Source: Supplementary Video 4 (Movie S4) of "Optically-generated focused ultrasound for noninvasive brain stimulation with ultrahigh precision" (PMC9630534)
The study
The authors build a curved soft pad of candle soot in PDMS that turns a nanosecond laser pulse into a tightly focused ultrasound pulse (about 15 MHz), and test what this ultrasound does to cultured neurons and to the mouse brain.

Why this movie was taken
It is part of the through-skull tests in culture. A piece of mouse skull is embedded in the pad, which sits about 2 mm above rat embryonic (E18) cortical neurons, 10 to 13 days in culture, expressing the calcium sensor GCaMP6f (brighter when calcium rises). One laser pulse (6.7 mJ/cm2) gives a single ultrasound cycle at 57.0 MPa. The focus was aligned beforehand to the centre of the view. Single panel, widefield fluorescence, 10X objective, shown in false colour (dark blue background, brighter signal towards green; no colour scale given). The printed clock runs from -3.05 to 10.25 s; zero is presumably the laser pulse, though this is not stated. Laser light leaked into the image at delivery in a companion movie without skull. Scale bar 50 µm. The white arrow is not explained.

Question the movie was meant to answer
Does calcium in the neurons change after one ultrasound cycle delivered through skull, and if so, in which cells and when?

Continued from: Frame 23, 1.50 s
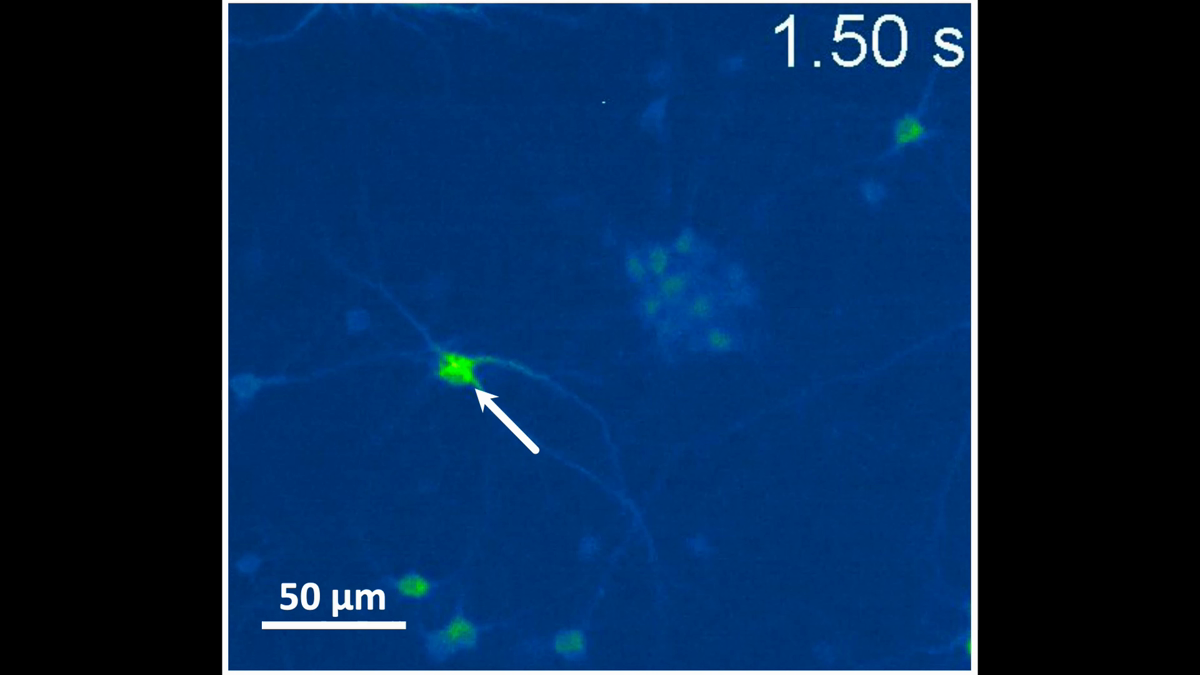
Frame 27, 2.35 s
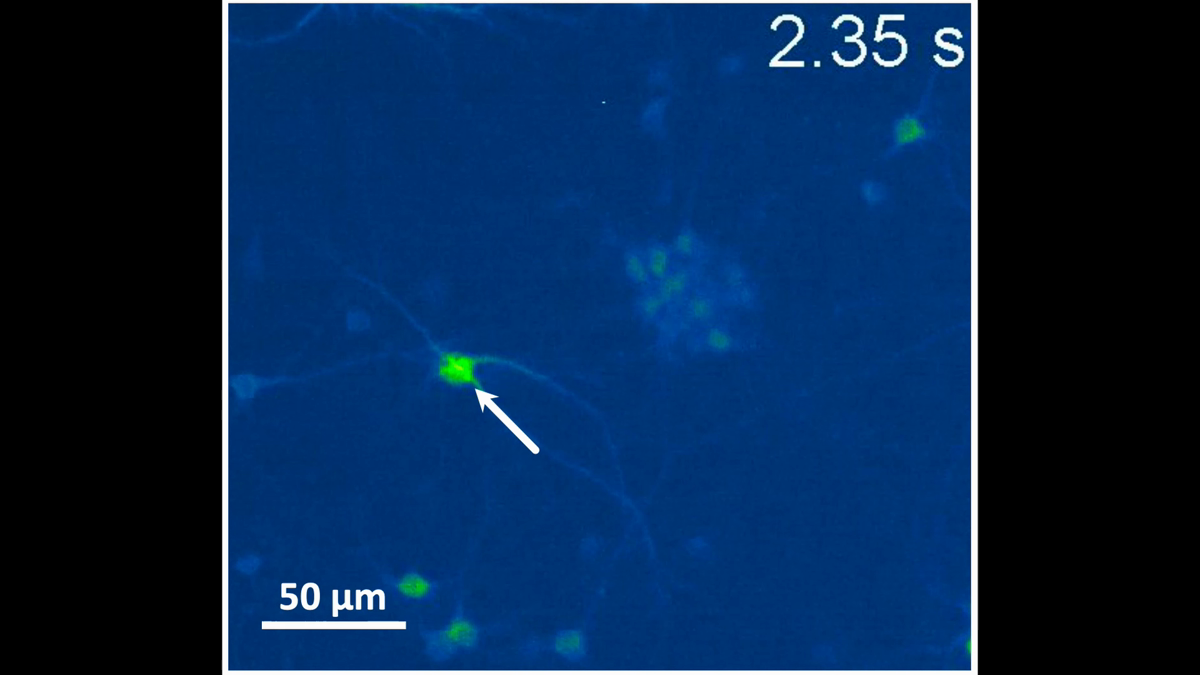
The arrowed neuron's calcium peaks in this interval: its soma and curved neurite are brightest at about 1.7 to 1.9 s, and by 2.35 s removal has begun to exceed entry. The soma dims a little while its high inner spot is still present. The near part of the curved neurite has already lost about a quarter of its gain, and the thin one opposite also fades. Thin neurites have much membrane for their small volume, so their pumps lower calcium faster than those of the soma; firing has probably slowed or stopped.

A peak and turn this early suggests a limited entry and not a growing tear.

The long neurite past the clump also fades but is still above its baseline, so its response was real and has lasted about two seconds. The faint soma about 38 µm away keeps its raised signal, and the bright neuron beyond the clump dims again after its rise at 1.50 s. The clump and close neighbour stay unchanged.

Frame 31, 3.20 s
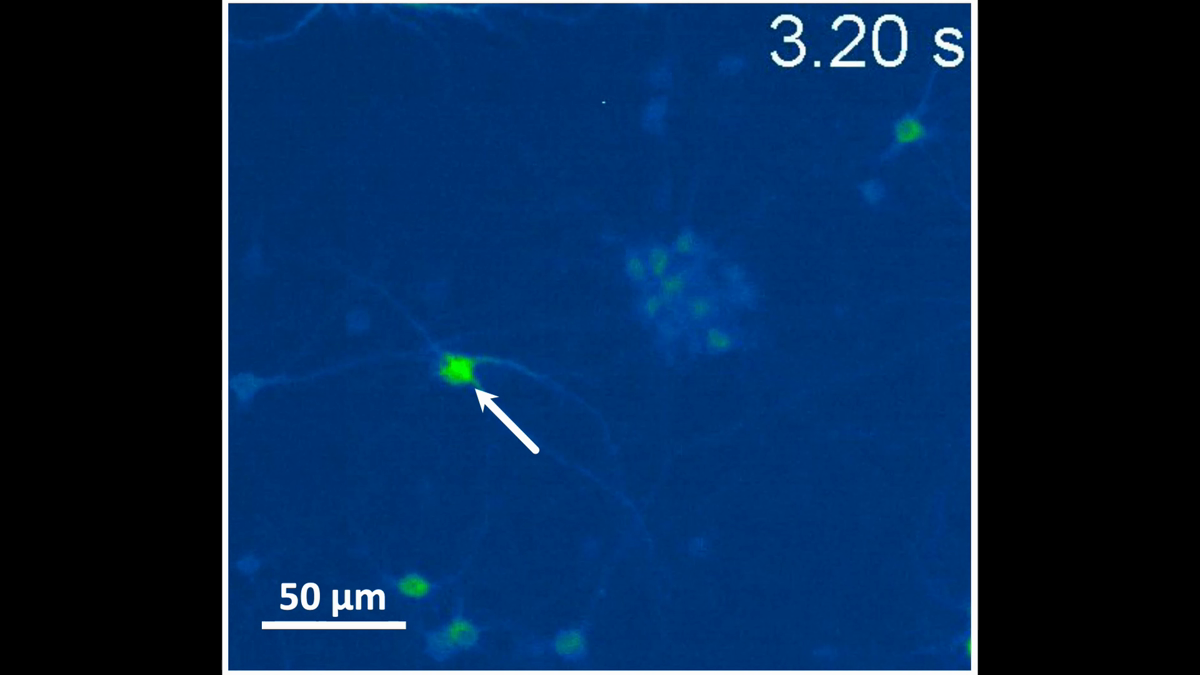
The arrowed neuron is past its calcium peak: removal by membrane pumps, exchangers and stores exceeds entry. Its soma loses the high inner spot, and the strongest signal shrinks toward the centre as the rim dims. The curved neurite, the thin one opposite and the fine neurite beyond the arrow all fade gradually. The clump and the close neighbour hold their level, so bleaching or a drop in illumination does not explain this.

Recovery argues against a membrane tear that stays open, since that would keep loading the cell; a small tear that resealed is still possible. The fall is nevertheless slow for GCaMP6f after a brief burst. Probably the cell is clearing a large load, or weak firing or channel entry continues.

The bright neuron beyond the clump brightens once more at 3.20 s, a rise like the one it made before the pulse, so its firing seems to go on independently. The faint soma about 38 µm from the arrowed cell is returning to its resting level.

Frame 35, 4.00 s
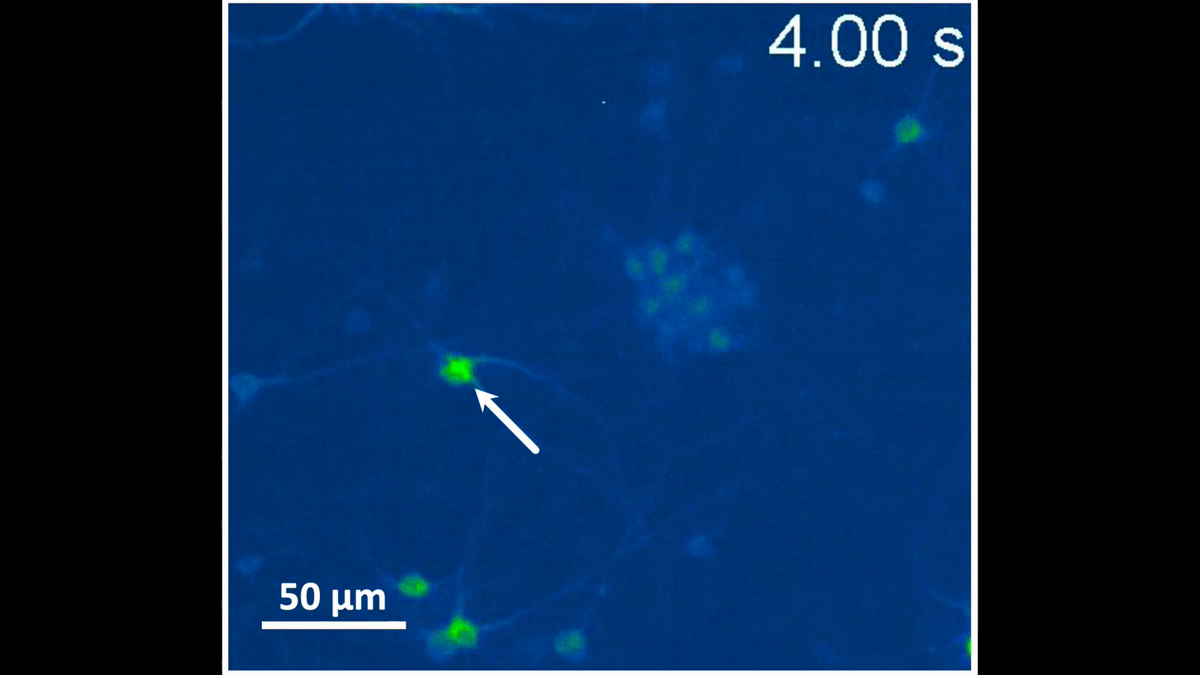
A small group of cells loads calcium together while the arrowed neuron keeps clearing its own. The largest rise is in a second neuron, about 90 µm from the arrowed one, which had been dimming since the start of the movie. Its soma starts to brighten at 3.60 s and climbs steeply through 3.75 and 4.00 s, and its upright process and a long second one become clear. A joint rise in soma and processes suggests spikes opening voltage-gated channels throughout the cell.

Two others join within about a quarter-second: the faint soma about 105 µm from the arrowed cell, which had also risen just before the pulse, and the bright cell at the margin with its neurite. Near-simultaneous rises in cells up to about 180 µm apart point to shared synaptic drive. Starting more than 3 s after the pulse, as the arrowed cell recovers, this looks like a spontaneous or indirect network event and not a direct ultrasound effect.

The arrowed soma's strongest signal shrinks slightly and its curved neurite fades. The clump does not rise, so the event involves only part of the network.

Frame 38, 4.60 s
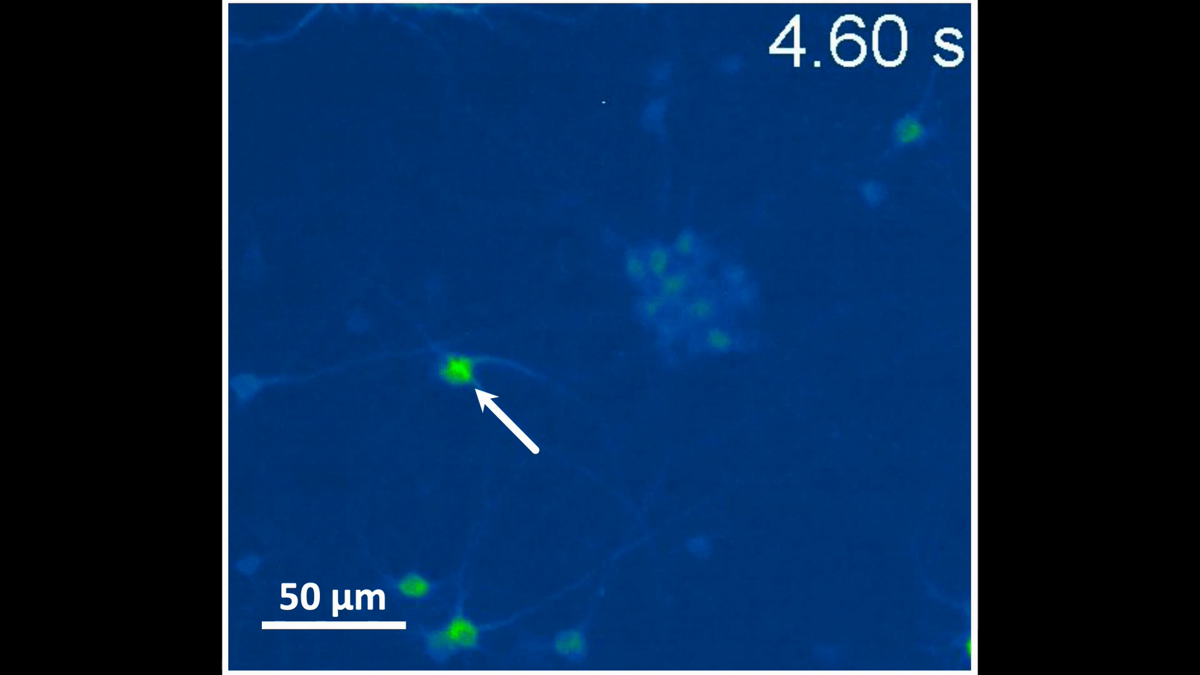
The second neuron stops gaining calcium: about a second after its rise began, entry and removal roughly balance. Its soma stays near its 4.00 s level and is only slightly lower at 4.60 s, its long process remains visible, and the upright one fades. A single short burst should already be dimming in GCaMP6f, so some firing probably continues. The rise stayed smaller than in the arrowed cell, which fits a weaker, later drive.

The arrowed neuron keeps clearing slowly. Its soma's rim dims a little more and its curved neurite loses contrast, yet its centre remains strongly lit more than two seconds after the peak. Mitochondria that took up calcium during the load may now be releasing it, which could prolong the tail; residual firing or entry would look the same.

The faint soma that rose with the second neuron begins to dim, the clump stays steady, and the bright neuron beyond it falls to its lowest signal so far. No further cell joins, so the shared event has ended without spreading.

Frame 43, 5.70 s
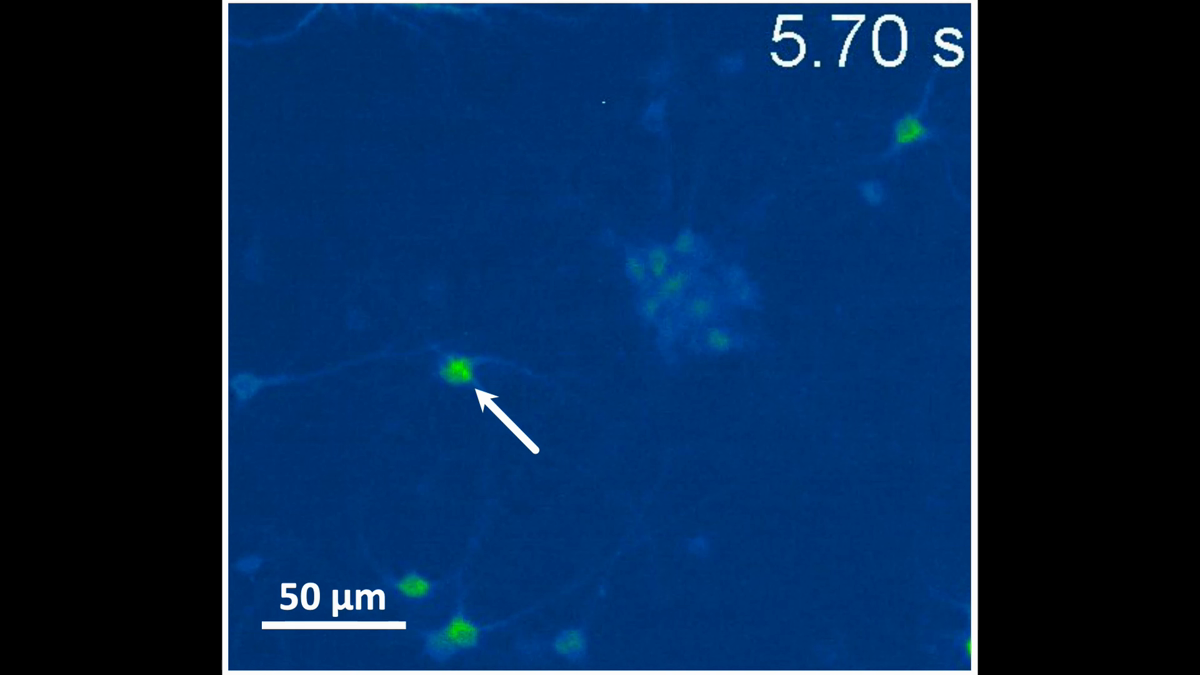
The bright neuron beyond the clump, the third to show a large change, loads calcium again, this time to its highest level yet. Its soma is steady until 5.00 s, then climbs through 5.25 and 5.45 s to a peak at 5.70 s. Its upright process strengthens and one on the opposite side emerges, so spikes are probably opening voltage-gated channels throughout the cell. Its baseline brightness therefore did not mean a saturated sensor.

It made similar smaller rises at -1.80 s, before the pulse, and several times since, so spontaneous firing is the simplest explanation. The cell lies roughly 180 µm from the arrowed one, and the clump between them stays steady, so no continuous wave of activity is visible. A small soma beside it brightens slightly, perhaps recruited by it or driven by the same input.

The second neuron is now clearing calcium: its soma dims steadily and its processes weaken a little, as expected if firing has slowed. The arrowed cell's soma and curved neurite dim further too.

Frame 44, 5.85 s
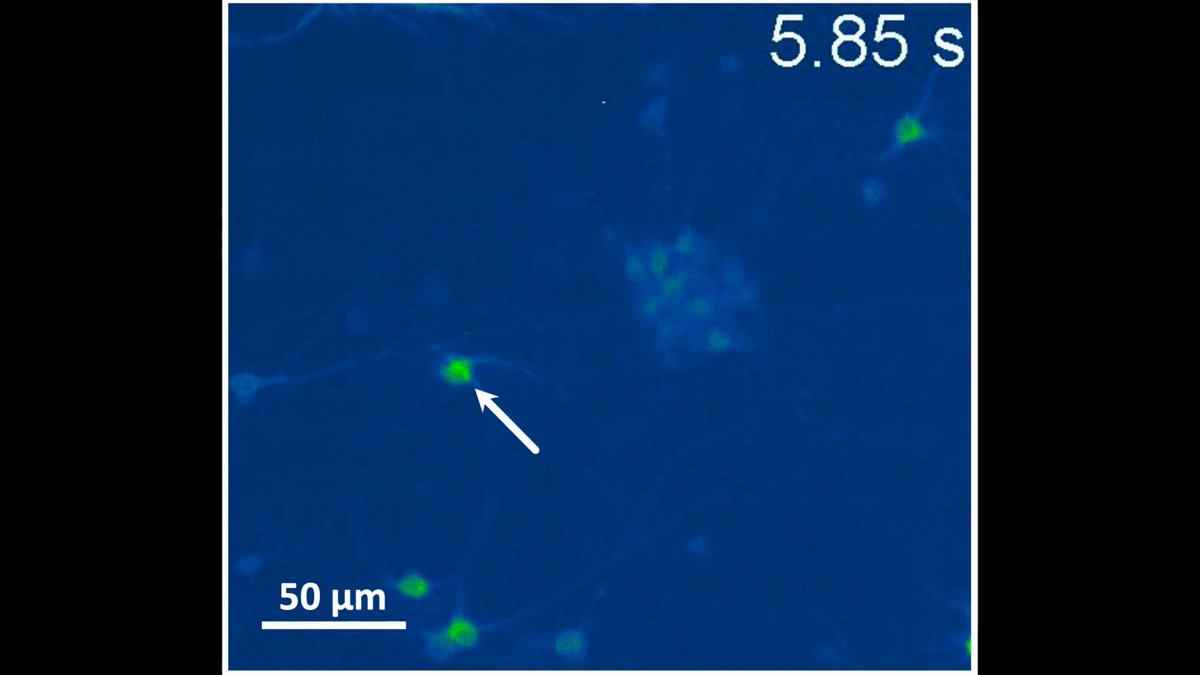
The third neuron stops gaining calcium over this 0.15 s: its soma holds its level after the climb that ended at 5.70 s. Its upright process and the one on the opposite side stay visible. Entry and removal are therefore close to balance. A rise that took roughly half a second and then levelled off fits a short train of spikes that has slowed or ended. GCaMP6f releases calcium over hundreds of milliseconds, however, so this interval is too short to tell a finished burst from weaker continued firing.

The small soma beside it keeps its slightly raised signal without gaining more, and the clump does not rise. The arrowed neuron keeps its strongly lit centre and faint neurites, and the second neuron's soma dims only slightly, as expected from slow clearance over so brief a step.

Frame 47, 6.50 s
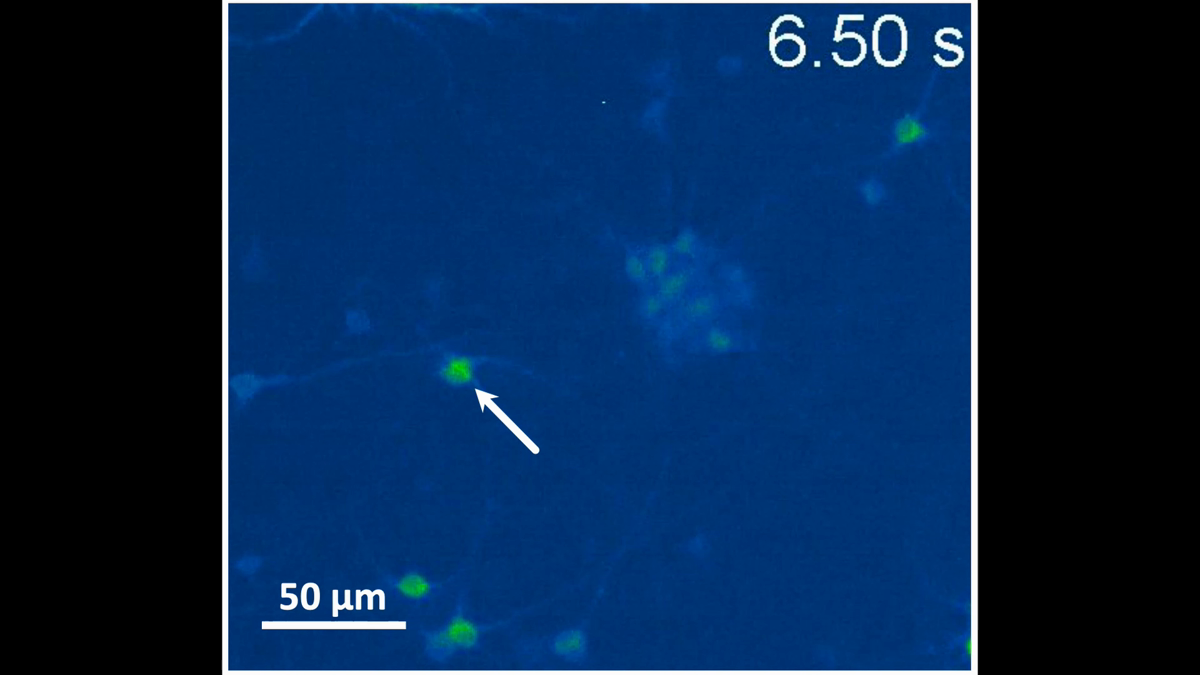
The third neuron is now clearing its calcium. Its soma dims steadily from 5.85 to 6.50 s, and the process facing the clump loses signal. This decline within about 0.8 s of the peak fits a short spike train that has ended, with pumps and exchangers removing a modest load.

The contrast with the arrowed neuron is informative: that cell climbed for nearly 2 s and took until about 6.25 s, more than 4 s after its peak, to lose half of its gain in signal. Both carry the same sensor, so slow GCaMP6f kinetics alone cannot explain the long response; a larger load, continuing entry or slower removal probably does.

The faint soma about 38 µm from the arrowed cell rises again by 6.10 s and further by 6.50 s, about 5 s after its rise at 1.25 s. It was also dimming at the movie's start, so it seems to fire repeatedly on its own or with its network, which weakens its earlier rise as evidence for a pulse effect. The second neuron keeps dimming, and the clump still shows no response.

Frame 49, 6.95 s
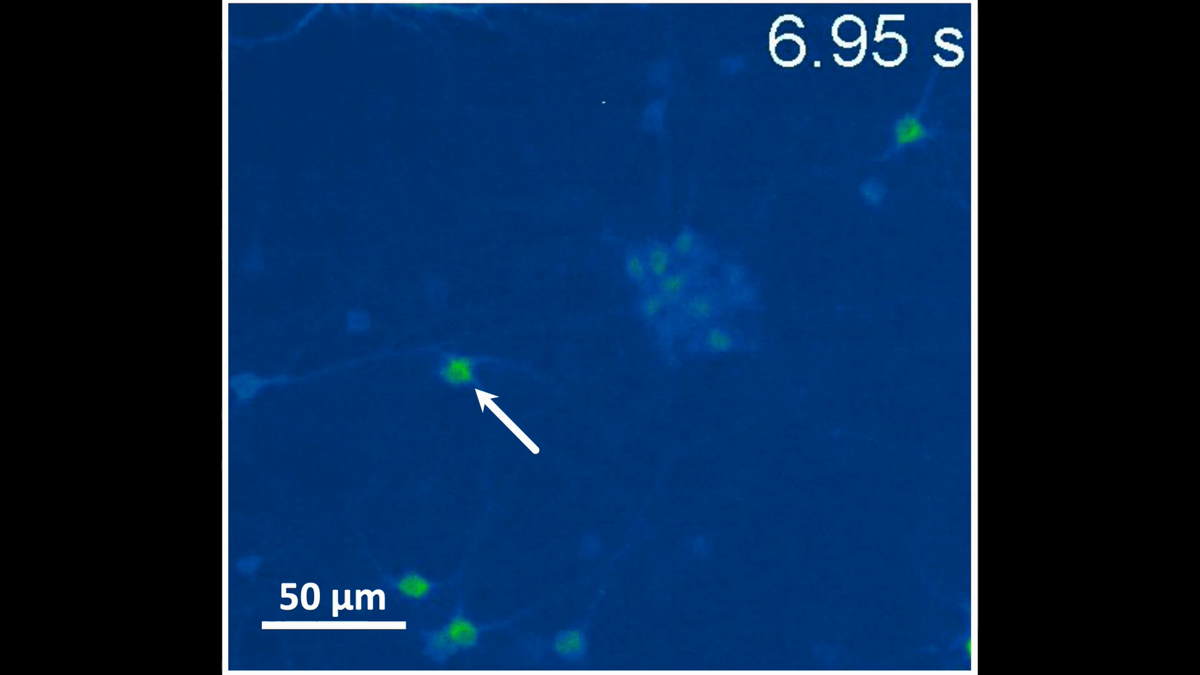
Two small calcium rises begin while the larger loads are still being cleared. The third neuron's decline ends with a fresh brightening of its soma and processes at 6.95 s, another in its series of short, repeated rises. The faint soma about 77 µm from the arrowed cell also brightens from 6.70 s, about 6 s after its first rise, so that earlier rise may have been spontaneous as well. Both now occur with no second pulse.

The arrowed cell is still clearing: its strongest signal contracts and the soma's edge dims, but the centre stays far above its near-background baseline almost 7 s after the pulse. Its soma keeps its outline, which again argues against gross rupture, although slow recovery could still reflect a stressed cell with weakened calcium pumping.

The faint soma about 38 µm from the arrowed cell keeps its raised signal, the second neuron dims further, and the clump remains steady.

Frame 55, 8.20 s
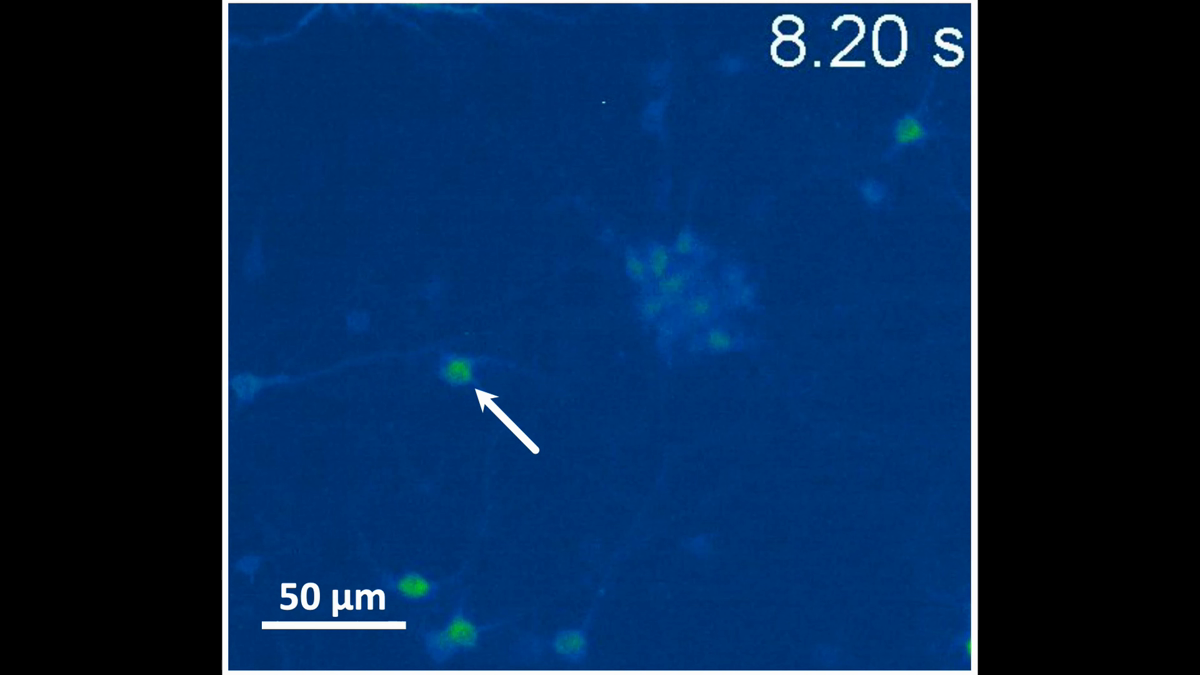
The arrowed neuron keeps exporting its calcium load, now a little further into recovery. Its soma's brightest region dims and contracts toward the centre over this 1.25 s, and the bases of its curved and thin neurites nearly merge with the background. The neurites have therefore come close to rest while the soma lags, as expected when a larger volume must be cleared through relatively less membrane. More than 8 s after the pulse the soma still holds about a third of its peak gain in signal. This persistent but shrinking signal fits slow pumping or calcium trickling back from stores better than an open tear.

The third neuron clears the small rise it made at 6.95 s: its soma dims clearly by 8.20 s and the process facing the clump loses signal. The second neuron's soma has dimmed close to its level just before the pulse, and the faint somata about 38 and 77 µm from the arrowed cell also fade. The clump stays steady, and no additional neuron starts a clear rise.

